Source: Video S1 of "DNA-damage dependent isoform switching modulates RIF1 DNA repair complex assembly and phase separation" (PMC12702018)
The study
RIF1 is a human genome-maintenance protein made as a long (RIF1-L) and a short (RIF1-S) splice isoform, which differ by 26 amino acids in the C-terminal domain (CTD). The authors compare the two isoforms, including how the CTD behaves in living cells.

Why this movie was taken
It is part of the basic description of the nuclear assemblies seen when the GFP-tagged CTD is expressed, probably by transient transfection in U-2 OS human osteosarcoma cells. Green is GFP-RIF1 CTD; no other marker is visible. Which isoform is shown is not stated. Single panel: a 3D volume in a box with printed axes, about 60 µm in x and y and 10 µm in z. No clock is printed. The first and last frames have the same viewing angle but different green objects, so it may be a time-lapse; the interval is unknown.

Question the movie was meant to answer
What is the three-dimensional form and arrangement of the GFP-RIF1 CTD assemblies, and does either change during the movie?

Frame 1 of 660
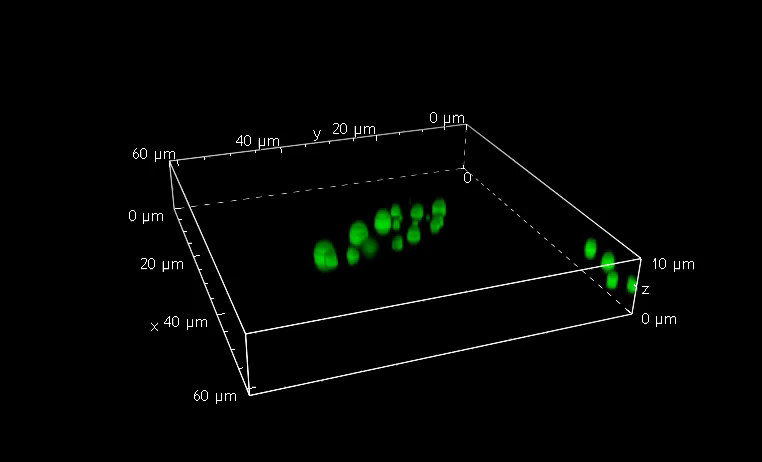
RIF1 is a large nuclear protein that, in other work, limits DNA end resection with 53BP1 and brings the phosphatase PP1 to chromatin to control replication timing. Its C-terminal domain carries PP1- and DNA-binding regions, and splicing adds or omits 26 residues there, giving RIF1-L or RIF1-S. This experiment expresses that domain alone, fused to GFP, and asks what kind of bodies it builds and whether they change.

At the start, the CTD is already strongly concentrated into separate bodies, with almost no GFP signal detectable between them at this display setting. A dozen or so bodies form a group about 20 µm long, the size of a U-2 OS nucleus, and four more at the edge of the volume probably belong to a second cell. No DNA marker confirms either nucleus.

The bodies range from specks to smooth-edged bodies up to about 3 µm across, far larger than typical repair foci. This rendering does not show whether they are solid or hollow: in single-plane movies from the same study, many similar bodies are round shells of protein around a dim lumen. Rounded outlines would suit liquid-like condensates, in which surface tension minimises area, but shape alone cannot exclude gels or overexpression aggregates. Their height is partly axial blur. Several bodies touch or overlap, including the largest pair; one frame cannot show whether they are fusing, merely adjacent, or superimposed in this view.

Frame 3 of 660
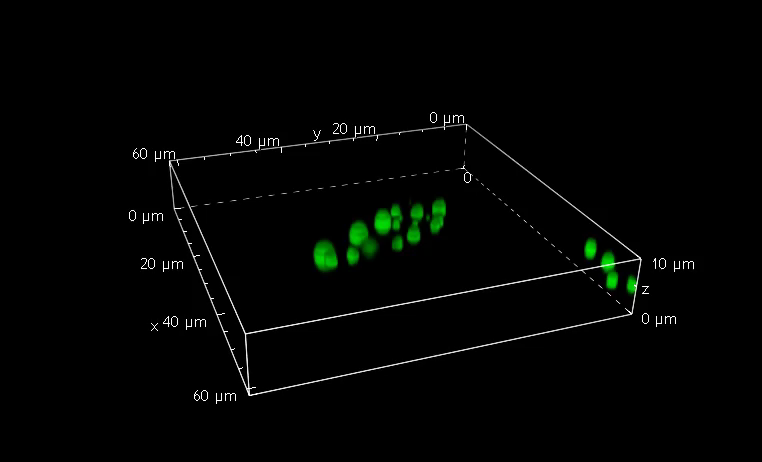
The GFP-RIF1 CTD bodies show no change here because both frames display the same recorded volume: every body in the main group and all four at the edge of the volume are the same to within image noise. The largest touching pair still shows the same boundary between its two lobes.

This says nothing about their material state, because no biological time separates the two frames. Even where time does pass, a body can keep its outline while its molecules exchange rapidly with the nucleoplasm, and viscous droplets held apart by chromatin can touch for a long time without fusing. A gel or solid aggregate would look equally still, so the sameness seen here favours none of these.

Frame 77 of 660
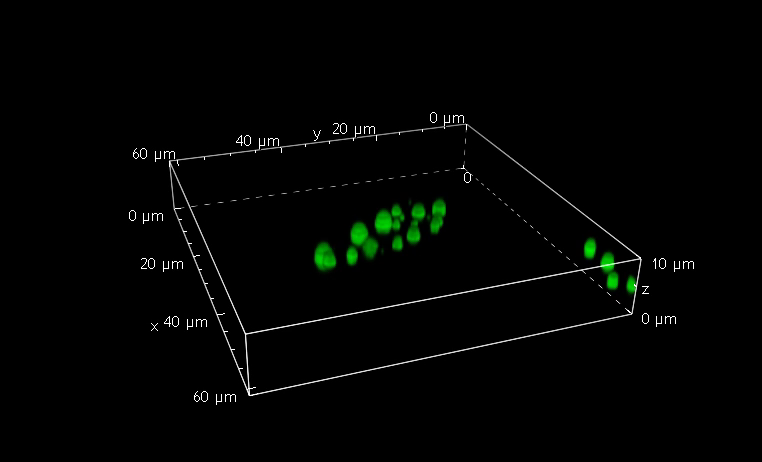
The GFP-RIF1 CTD assemblies change individually while keeping their overall arrangement. The clearest event comes first: between two successive volumes, the second-largest body loses about a sixth of its outline area, narrows and brightens, and a small body on the near side of the group brightens by about a quarter. Both then hold their more compact or brighter form. In single-plane movies from the same study, hollow shells of this protein abruptly lose their lumen and become smaller, brighter, filled bodies, so collapse of a hollow condensate is the likeliest explanation. Tilting or movement in depth remains possible.

The dim body beside the second-largest one brightens and sharpens step by step, and a faint speck becomes detectable next to it. These could be taking up CTD from the nuclear pool, or drifting into better view. At the very end, the largest pair shrinks by about a seventh without brightening, which suits a shift in depth better than collapse.

No fusion is visible. The largest pair keeps its internal boundary, and most bodies hardly move, as would be expected if chromatin confines them, though a gel-like state would also resist merging.

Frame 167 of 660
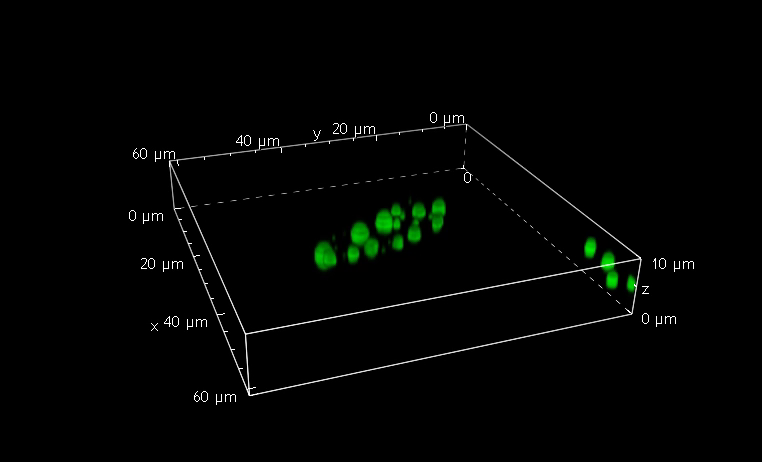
The first nucleus is probably forming additional GFP-RIF1 CTD assemblies while its large bodies persist. Faint specks emerge one after another in the gaps beside the largest pair, and another appears near the previously noted speck, which has persisted. They strengthen over successive volumes and stay in place during this interval, so they are unlikely to be detection noise.

This pattern would fit nucleation from a dilute CTD pool above saturation, with new assemblies starting where existing bodies do not capture all the free protein. The summed signal of the group stays nearly constant, however, so continued expression is not visible as a rising total. Small CTD clusters crossing the display threshold or moving into the imaged depth could look similar. The second group gains no visible specks, which weakly argues against a general brightness change.

The large bodies in contact do not visibly merge, and the largest pair keeps its boundary. The second-largest body, which had contracted, slowly widens and dims again, as a refilling lumen would make it do. One small body in the middle of the group brightens sharply in one step and then fades, which may be a brief collapse of the same kind. Emerging specks alongside these bodies show no sign of net coarsening so far, but do not distinguish slow liquids from gels.

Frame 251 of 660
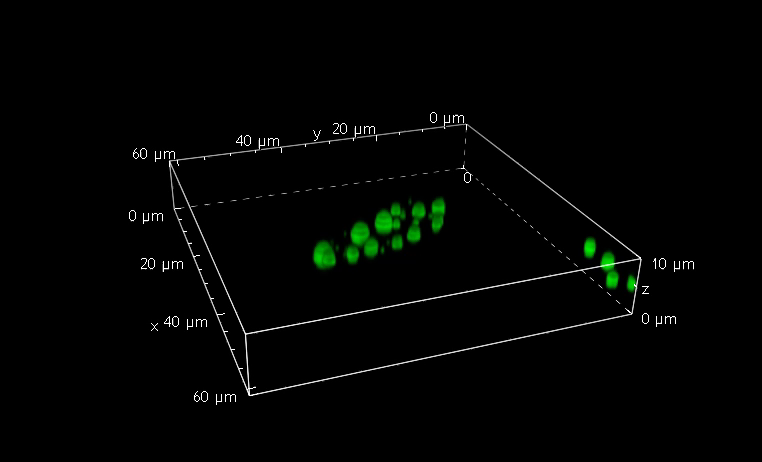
The small GFP-RIF1 CTD assemblies now look more mobile and less uniform in fate than the large bodies, which hold their positions. Of the specks beside the largest pair, one fades or shifts closer to its neighbour, while another becomes visible against the flank of the second-largest body. A third, in the gap along the near side of the group, persists and ends more compact and brighter.

Small assemblies would be expected to diffuse further between chromatin barriers and to gain or lose protein more readily than large ones. Movement in depth could produce the same appearances.

Some larger bodies dim slightly, but photobleaching is unlikely to be the cause: the summed signal of the main group does not fall, and the formerly dim body keeps brightening. The body nearest the largest pair dims while broadening, partly because a faint speck now joins its flank. Slow swelling around a growing lumen would also dim a body without removing protein. No contact resolves into fusion: the largest pair and the bridged bodies at the opposite end stay distinct, suggesting slow or arrested coalescence if they truly touch.

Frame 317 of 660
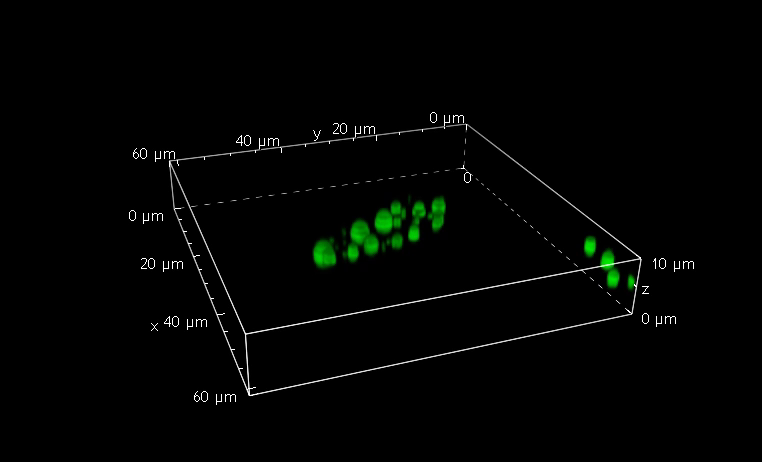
GFP-RIF1 CTD bodies are contracting one at a time, rather than the group separating into pieces. Early in the interval, the body nearest the largest pair becomes narrower and about a fifth brighter in a single step, and the dim shoulder on its flank resolves into a separate speck beside it. At the very end, the lower of two bridged bodies also narrows and brightens by about a fifth, while its upper partner becomes lobed, with a dim notch on one side.

Narrowing with brightening means the protein has become more concentrated in this view, which breaking in two would not explain. Single-plane movies from the same study show hollow shells contracting into filled bodies, and one large shell opening on one side into a C shape as it does so. The notch could therefore be a shell caught while opening. Tilting or movement in depth could also produce it, since this view shows no lumen directly.

Other specks become more distinct in the gaps between large bodies. The largest pair keeps its outline, though its internal boundary looks softer, which is not enough to call fusion. Small assemblies persisting among large ones still show no clear net coarsening.

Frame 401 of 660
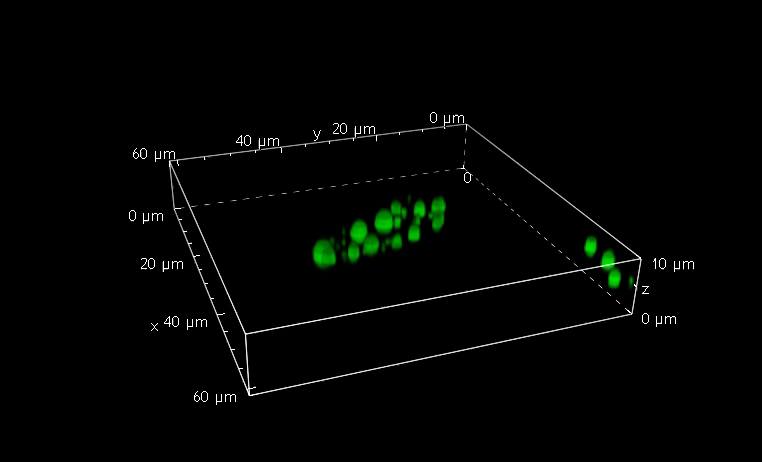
The bridged GFP-RIF1 CTD body that was lobed with a dim notch contracts in the next recorded volume into a compact oval, clearly narrower and about a quarter brighter, and it stays that way. In the same step, the second-largest body again loses about a tenth of its outline and brightens by about a seventh. Both changes suit a hollow fluid shell that opens, loses its lumen and rounds up under surface tension. In other work, vacuoles in DNA droplets also grow, burst and grow again (PMC10275875). Rotation could hide a notch, but would not so readily narrow and brighten two separate bodies together.

The largest pair remains two-lobed, so its contact has still not resolved into one sphere, and specks persist between the large bodies.

The second cell is probably drifting slightly out of the imaged volume, rather than dissolving one of its assemblies. Its outermost body narrows, shortens and dims over successive volumes to about a third of its starting outline, while its three neighbours shift slightly toward the same edge. A rounded body cut by that boundary would lose signal this way. Ostwald ripening, in which small droplets lose protein to larger ones, could also shrink it, but the neighbours do not clearly grow.

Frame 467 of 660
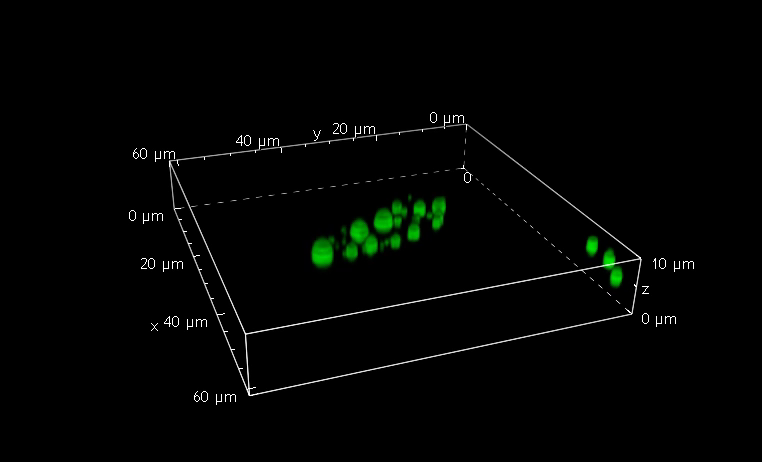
The largest pair of GFP-RIF1 CTD bodies has now probably fused, the first convincing coalescence in this movie. The two lobes keep their boundary in every volume until the last step of the interval, when a single smooth oval with no seam replaces them. It is about as wide as the pair but a tenth taller, with an eighth more outline area, so this is not the narrowing seen when single bodies contract. Merging and rounding together are what surface tension does to fluid condensates, so this favours liquid-like behaviour over a rigid aggregate and weakens my suggestion of arrested coalescence. One lobe rotating behind the other remains possible, but less likely.

The long contact followed by merging within one recorded step suggests that the slow step was opening a connection between the bodies, perhaps because chromatin or a surface layer kept them apart. In simulations of nucleoli, the chromatin network creates such a barrier (PMC8613291). Other touching bodies remain distinct, though the lower one of the far pair brightens in one step, and a nearby speck has moved against its larger neighbour without clearly merging.

In the second cell, the outermost body disappears while its neighbours persist and edge outward, supporting drift out of the volume.

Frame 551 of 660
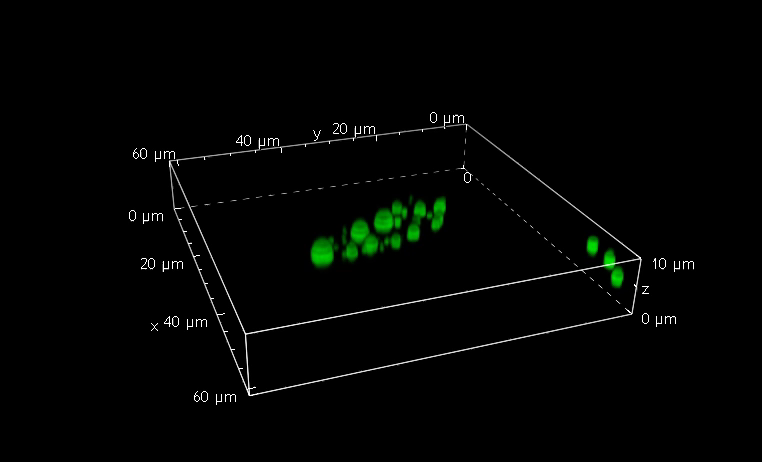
Another GFP-RIF1 CTD body has contracted, in an otherwise quiet phase. At the opposite end of the group from the largest body, the upper of the two touching bodies starts broad with a dim indentation, then in one step loses about a seventh of its width and brightens by about a fifth, and largely holds that form. Absorbing a small assembly would enlarge it instead, so collapse of a hollow body is the better fit, although rotation or movement in depth is not excluded. It still touches its lower partner without merging. In the same step, a small body in the middle of the group brightens sharply, as it has done before and faded, which suggests that contraction and slow recovery can repeat.

The body formed from the largest pair stays a single smooth oval throughout. That persistence supports fusion over one lobe temporarily hiding behind the other, though depth overlap is not fully excluded.

Small assemblies persist in the gaps, and one beside a mid-sized body becomes more distinct. Large bodies are therefore not visibly draining them, so coarsening by Ostwald ripening, if present, is slow. The second cell's three bodies barely change.

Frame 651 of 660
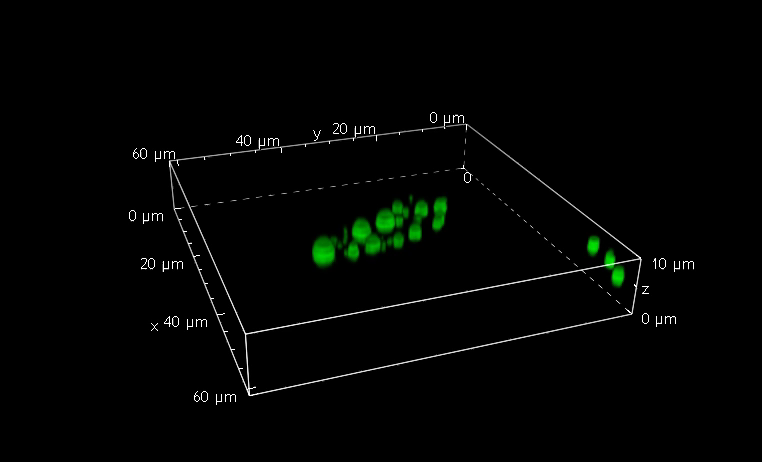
One small GFP-RIF1 CTD assembly has probably been absorbed by a larger neighbour. Near the far end of the group, a speck lies between a mid-sized body and the touching pair. Early in the interval it joins that body's flank, and in the next volume it is gone, leaving the recipient rounded and about a tenth larger in outline, which it stays for the rest of the interval. Contact, loss of the speck and enlargement of the neighbour together fit coalescence of a fluid condensate. Some of the growth may be slow swelling, so dissolution or movement in depth of the speck is less likely but not excluded.

Beside the second-largest body, stacked specks become a more continuous streak, perhaps small assemblies joining or overlapping along depth. Other specks persist, so removal of small assemblies is selective and local contact probably matters more than general Ostwald ripening.

The probable fusion product of the largest pair remains a smooth oval, while the far touching pair stays distinct. The group keeps its arrangement through a slight shared drift, consistent with slow, infrequent coalescence among bodies confined in the nucleus.

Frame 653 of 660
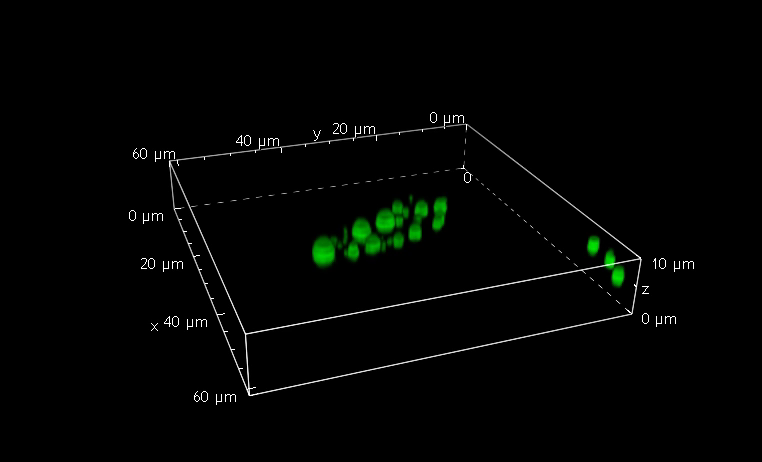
The GFP-RIF1 CTD assemblies do not change over these two frames, which display the same recorded volume. The smooth oval left by the largest pair, the touching pair at the far end, the specks between the large bodies and the second cell's three bodies all keep their form, brightness and neighbours.

No biological time passes here, so the stillness adds nothing about material state and cannot test whether the remaining specks or the streak beside the second-largest body are lasting structures; only their presence in earlier volumes supports that. The streak could still be several small assemblies overlapping in depth. The absence of the speck that was probably absorbed is likewise the same observation shown again. Molecules may be exchanging within these outlines, which this movie cannot reveal without bleaching or a second label.

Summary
The GFP-tagged RIF1 C-terminal domain (CTD) concentrates into rounded bodies that probably behave as fluid, slowly coalescing and partly hollow condensates within a nucleus. The movie is a time-lapse of 22 recorded volumes, each held for about 30 frames. At frame 1, about a dozen bodies up to about 3 µm across form a nucleus-sized group, with four more probably in a second cell. Individual bodies then narrow and brighten in single steps: the second-largest at frames 17 and 347, the one nearest the largest pair at 257, two bridged bodies at 317 and 347, and one of the far pair at 497. Some later dim and widen again. This probably marks collapse and refilling of hollow shells. By frame 167 small specks are visible between the large bodies, by nucleation or movement in depth. The largest pair stays two-lobed until frame 465 and is one smooth oval from 467 to the end, which is probably fusion. One speck joins a neighbour at frame 557 and is gone by 587, leaving the neighbour about a tenth larger. The second cell's outermost body shrinks by frame 401 and is gone by 467, probably by drifting out of the volume. No clock is shown, so rates cannot be given.

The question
The movie answers this partly. The CTD forms separate, mostly rounded or oval bodies of very unequal size, spread through a group about 20 µm long (frame 1). Their height is uncertain because of axial blur, and this view does not show whether they are hollow. The arrangement is largely stable, while individual bodies contract (frames 17, 257, 347, 497), specks become visible (frame 167), the largest pair merges (frame 467) and one speck is probably absorbed (frames 557 to 587). This supports fluid bodies over rigid aggregates, though from one viewing angle. Without a DNA marker, time scale or named isoform, the movie cannot confirm nuclear location, measure fusion speed or compare RIF1-L with RIF1-S.

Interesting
1. Bodies contract and brighten one by one, then some swell and dim, and one small body does so at frames 137, 377 and 497. In single-plane movies from the same study, hollow shells lose their lumen, shrink by about 15 to 25% in area, and slowly form a new one. Vacuoles in DNA droplets also grow and burst repeatedly (PMC10275875). Confidence is moderate, since no lumen is seen here. Fast optical sections with a lumen marker would test it.

2. The largest pair stays in apparent contact for 16 recorded volumes, then merges between two. Opening a connection may be the slow step, with chromatin or a surface layer as the barrier. Confidence is moderate. Faster imaging with labelled DNA, plus pushing bodies together in vitro, would test this.

3. Small assemblies persist among large ones from frame 167 to the end. Chromatin confinement or a very low dilute CTD concentration could slow ripening, or the specks could be a different, chromatin-bound state. Confidence is moderate that they persist and low on the cause. Single-assembly tracking and DNA-binding mutants of the CTD would separate these.

4. The main group's bodies form two rough rows, which could follow the nuclear periphery; in mouse cells, Rif1 associates with lamin B1 (PMC4724237). Confidence is low, because the oblique view mixes depth with lateral position. Lamin and DNA labels would test it.

